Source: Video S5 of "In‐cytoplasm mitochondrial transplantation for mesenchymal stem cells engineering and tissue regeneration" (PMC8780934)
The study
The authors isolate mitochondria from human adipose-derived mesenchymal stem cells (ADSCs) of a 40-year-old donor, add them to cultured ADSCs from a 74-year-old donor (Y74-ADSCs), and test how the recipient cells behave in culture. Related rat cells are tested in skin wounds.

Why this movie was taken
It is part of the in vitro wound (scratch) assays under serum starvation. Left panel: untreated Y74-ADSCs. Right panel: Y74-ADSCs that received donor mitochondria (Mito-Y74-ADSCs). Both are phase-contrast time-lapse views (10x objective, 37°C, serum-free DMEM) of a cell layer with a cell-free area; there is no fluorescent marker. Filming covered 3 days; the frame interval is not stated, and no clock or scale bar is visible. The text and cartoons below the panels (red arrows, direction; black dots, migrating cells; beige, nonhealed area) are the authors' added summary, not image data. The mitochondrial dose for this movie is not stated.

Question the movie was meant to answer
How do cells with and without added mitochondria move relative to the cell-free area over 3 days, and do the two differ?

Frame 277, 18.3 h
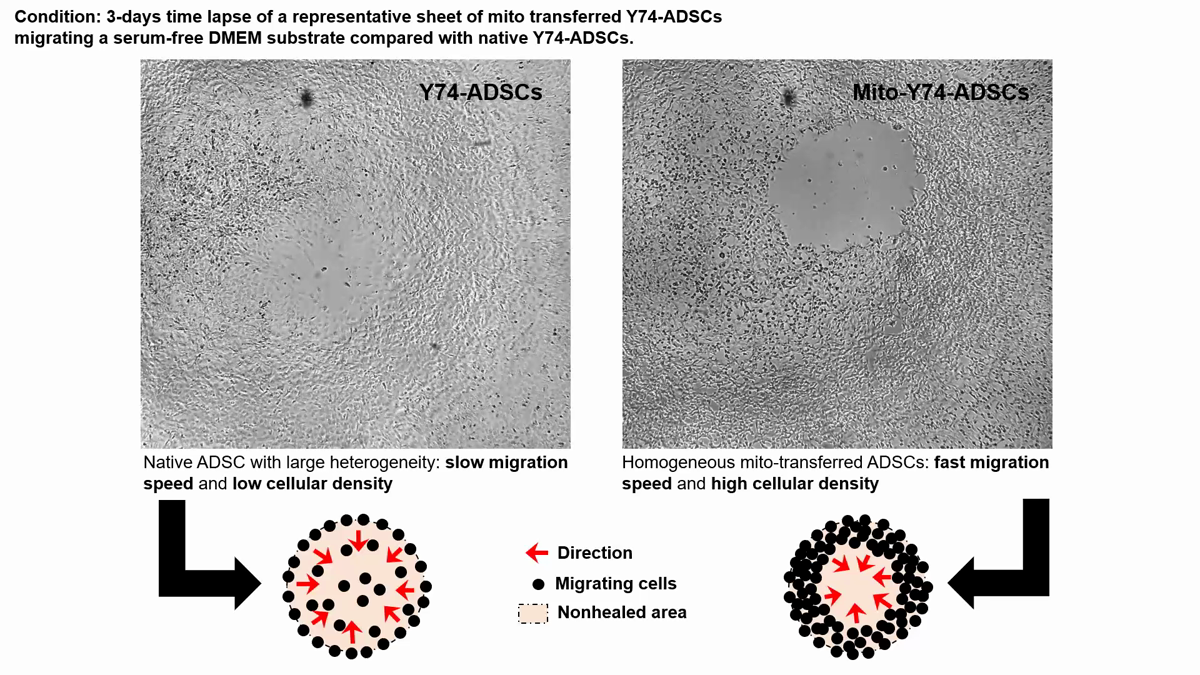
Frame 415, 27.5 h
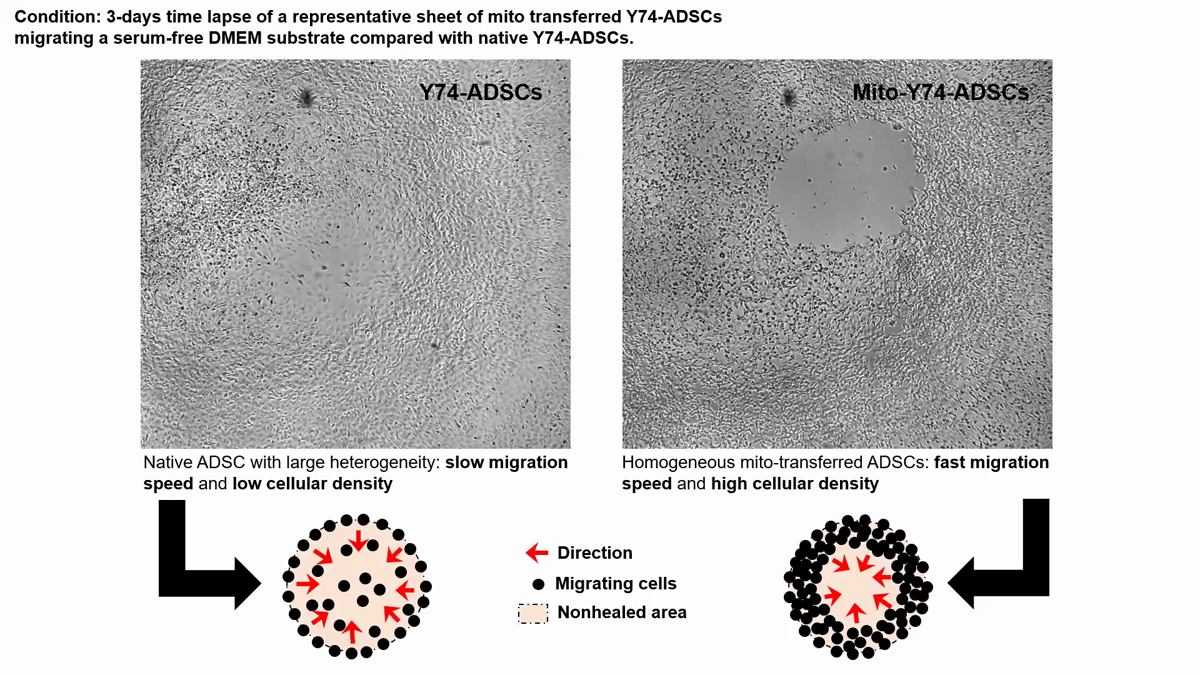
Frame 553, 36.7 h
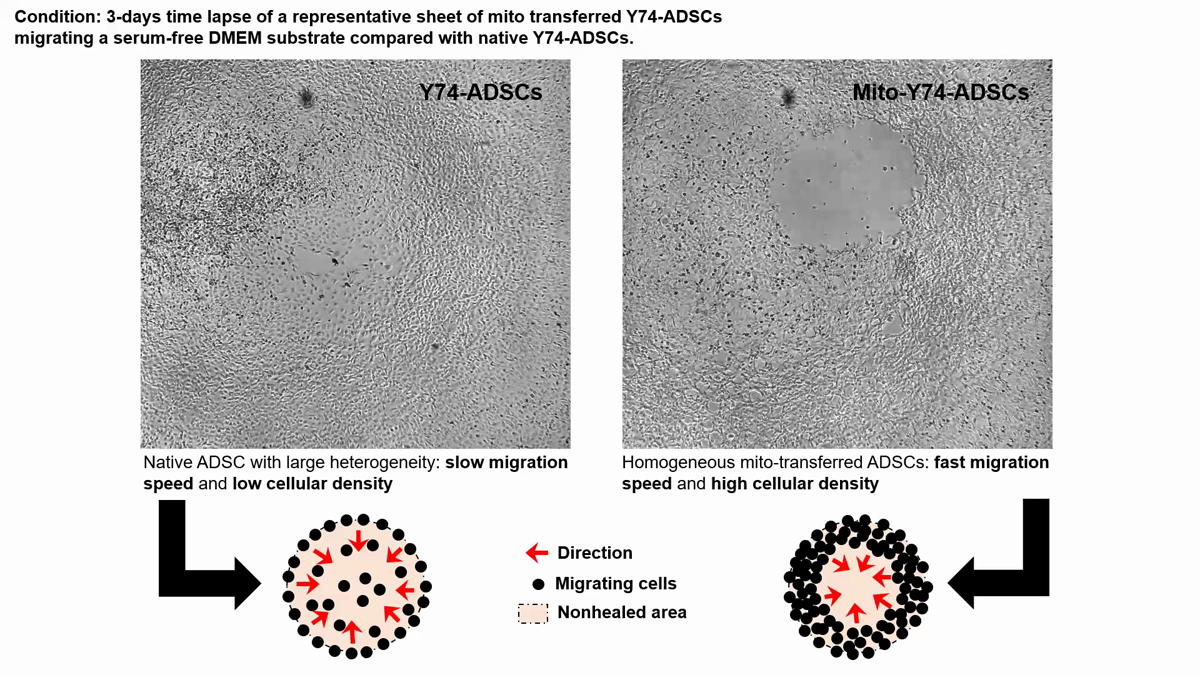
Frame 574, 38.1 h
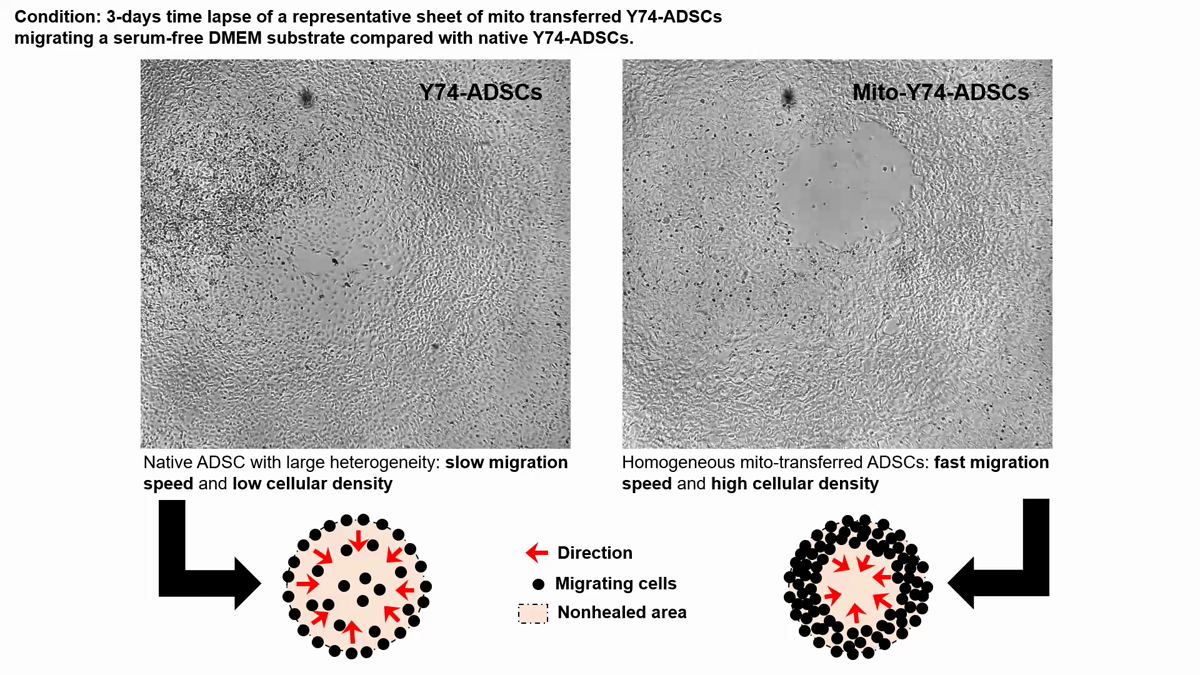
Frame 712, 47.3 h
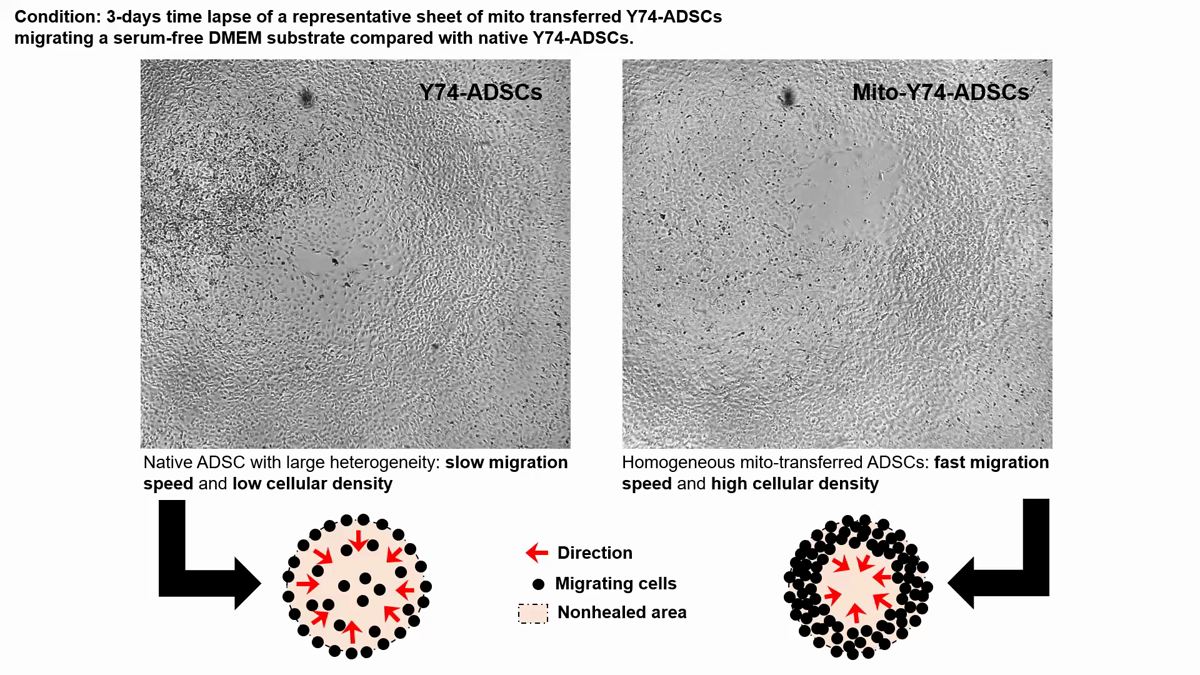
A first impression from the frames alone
A nearly closed strip snaps open when one spanning cell lets go. Seen (per the frame-by-frame notes; the contact sheets only bracket it between 35.0 and 36.7 h): at about 35.1 h a thin cell crossing the last strip releases within one step. Its material springs to the upper rim, and over about an hour the strip widens into a lens-shaped clearing lined by elongated cells, while the rest of the sheet does not jump. Established: spread mesenchymal cells pull on their adhesions through actomyosin, and tethers recoil when an adhesion fails. Inference: thin cover may be held across the gap by a few tensed cells, so late closure can reverse, and 'covered area' may overstate stable healing. The hour of slow widening after the fast recoil suggests neighbours were also under tension or lost guidance, beyond passive recoil of one cell.

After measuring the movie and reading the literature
A nearly closed cell gap tears open again
Near the end of the untreated recording, the thin band of cells closing part of the last gap breaks in a single step, its pieces pull back to opposite sides, and a small clear hole grows until the recording stops.

What could not be tested comes first: there is one tear in one untreated field, no replicate gap, and no measure of force, adhesion or cell death. The cause is therefore inferred.

The event itself is real. The thin cover over part of the last strip breaks between kept frames 527 and 529. Material on its upper side jumps about 7 pixels in one step (kymographs). By the same flow measure, 1 of 70 steps near this gap, and 0 of 110 near the treated gap, has a recoil patch this large: 842 pixels, against at most 260 and 177 elsewhere. Change is about three times normal within 20 pixels and below normal beyond 30. The panel does not shift, contrast is unchanged, and the periodic video refresh falls elsewhere.

Three parts of the first account need correcting. Not everything goes to the upper rim: a dark fragment slides to the lower rim by frame 541. Several bodies and the neighbouring clump move, so a single spanning cell is not shown. And the clock is wrong: the panels play one after the other, so if each spans three days the break is at about 70 hours and the widening lasts about two, ending only because the recording ends.

The reopening is also smaller than it first looks. Low-texture area rises from 261 pixels just before the break to 544, and rises in all nine measurement settings. But it had been 376 at frame 515, and in one setting the net gain over that frame is only 13%. The strip was never fully closed.

The likeliest reading is ordinary: a taut band lost its hold, recoiled, and the freed edges went on retracting. The clump's earlier movement and flattening may reflect loading. Death of a bridging cell in serum-free medium would look similar and is not excluded; a pull by debris, or a small sheet-wide shift five steps earlier, is less likely.

The passages of the paper searched do not mention the event, and Figure 3 shows a different 12-hour scratch assay. Supplementary Figure S5 could not be displayed. The two other movies opened show no gap. The nearest paper opened describes self-rupture of contractile epithelial layers; others report recoil after contacts are broken, spontaneous holes, and widening after cuts. I found no report of uncut reopening in a late stem-cell gap, within ten short searches. What remains is one new example of a known kind, and a caution for area-based closure.

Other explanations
1. Death of the bridging cell in serum-free medium, the tear being its consequence (about 17%). For: dark rounded bodies, including the adjacent clump, whose dark area grew from 6 to 16 px between frames 421 and 469. Against: no fragmentation resolved. Not excluded; no viability marker.

2. Debris or the dark clump pulling the band (about 8%). For: the clump moves with the band, and moved and flattened 7 kept steps earlier. Against: it moves less (about 3 px) than the band (about 7 px).

3. Field disturbance as trigger (about 4%). For: sheet-wide shift at 517-519, 5 kept steps before. Against: strip height hardly changed then (8.9 to 8.3 px).

4. Codec, splice or focus artefact (about 1%). Against: away from the refresh frames, contrast unchanged (46.78 to 46.77), clearing persists in every later moving frame.

The slow widening cannot be assigned: lost guidance, passive relaxation and active retraction all fit.

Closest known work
Nearest opened: PMC11525174 (passages). Suspended epithelial monolayers self-rupture when myosin contractility is raised, and blebbistatin prevents it. Same: tearing by cell-generated stress, if our reading is right. Differs: drug-induced, epithelial, no substrate.

PMC3167843 (passages): epithelial sheet retracts when contacts are broken with trypsin. Same: recoil on release. Differs: imposed, epithelial.

PMC13469578 (passages): simulation, with cited MDCK experiments, of spontaneous holes whose border cells align and promote growth. Differs: epithelial, soft or low-friction substrate.

PMC4799373 (passages): cut fibroblast microtissues lose tension as the gap widens. Differs: surgical, 3D.

PMC4309897 (searched passages): closure over non-adherent gaps; no reopening in passages returned.

PMC10881163 (abstract only): fibroblast rear retraction is irregular and abrupt.

Left as new: one uncut reopening in a late gap of human adipose stem cells.

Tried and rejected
Stage jump, splice, focus and codec refresh at 527-529: rejected. The 499-505 opening as a second reopening: not accepted, coincides with the refresh. The 513-515 jump as an independent tear: it is the clump moving. Treated-panel tears: three jump sites look like drifting blobs or a rounding cell; its low-texture area does rise 25% at 937-953 and 981-997 (up to 171 px, against 283 px here), but those frames show no abrupt tear, and the flow scan finds none. Other movies as replicates: no gap. 35.1 h as real time: rejected. Doubling of the hole as its true size: weakened, baseline dependent.

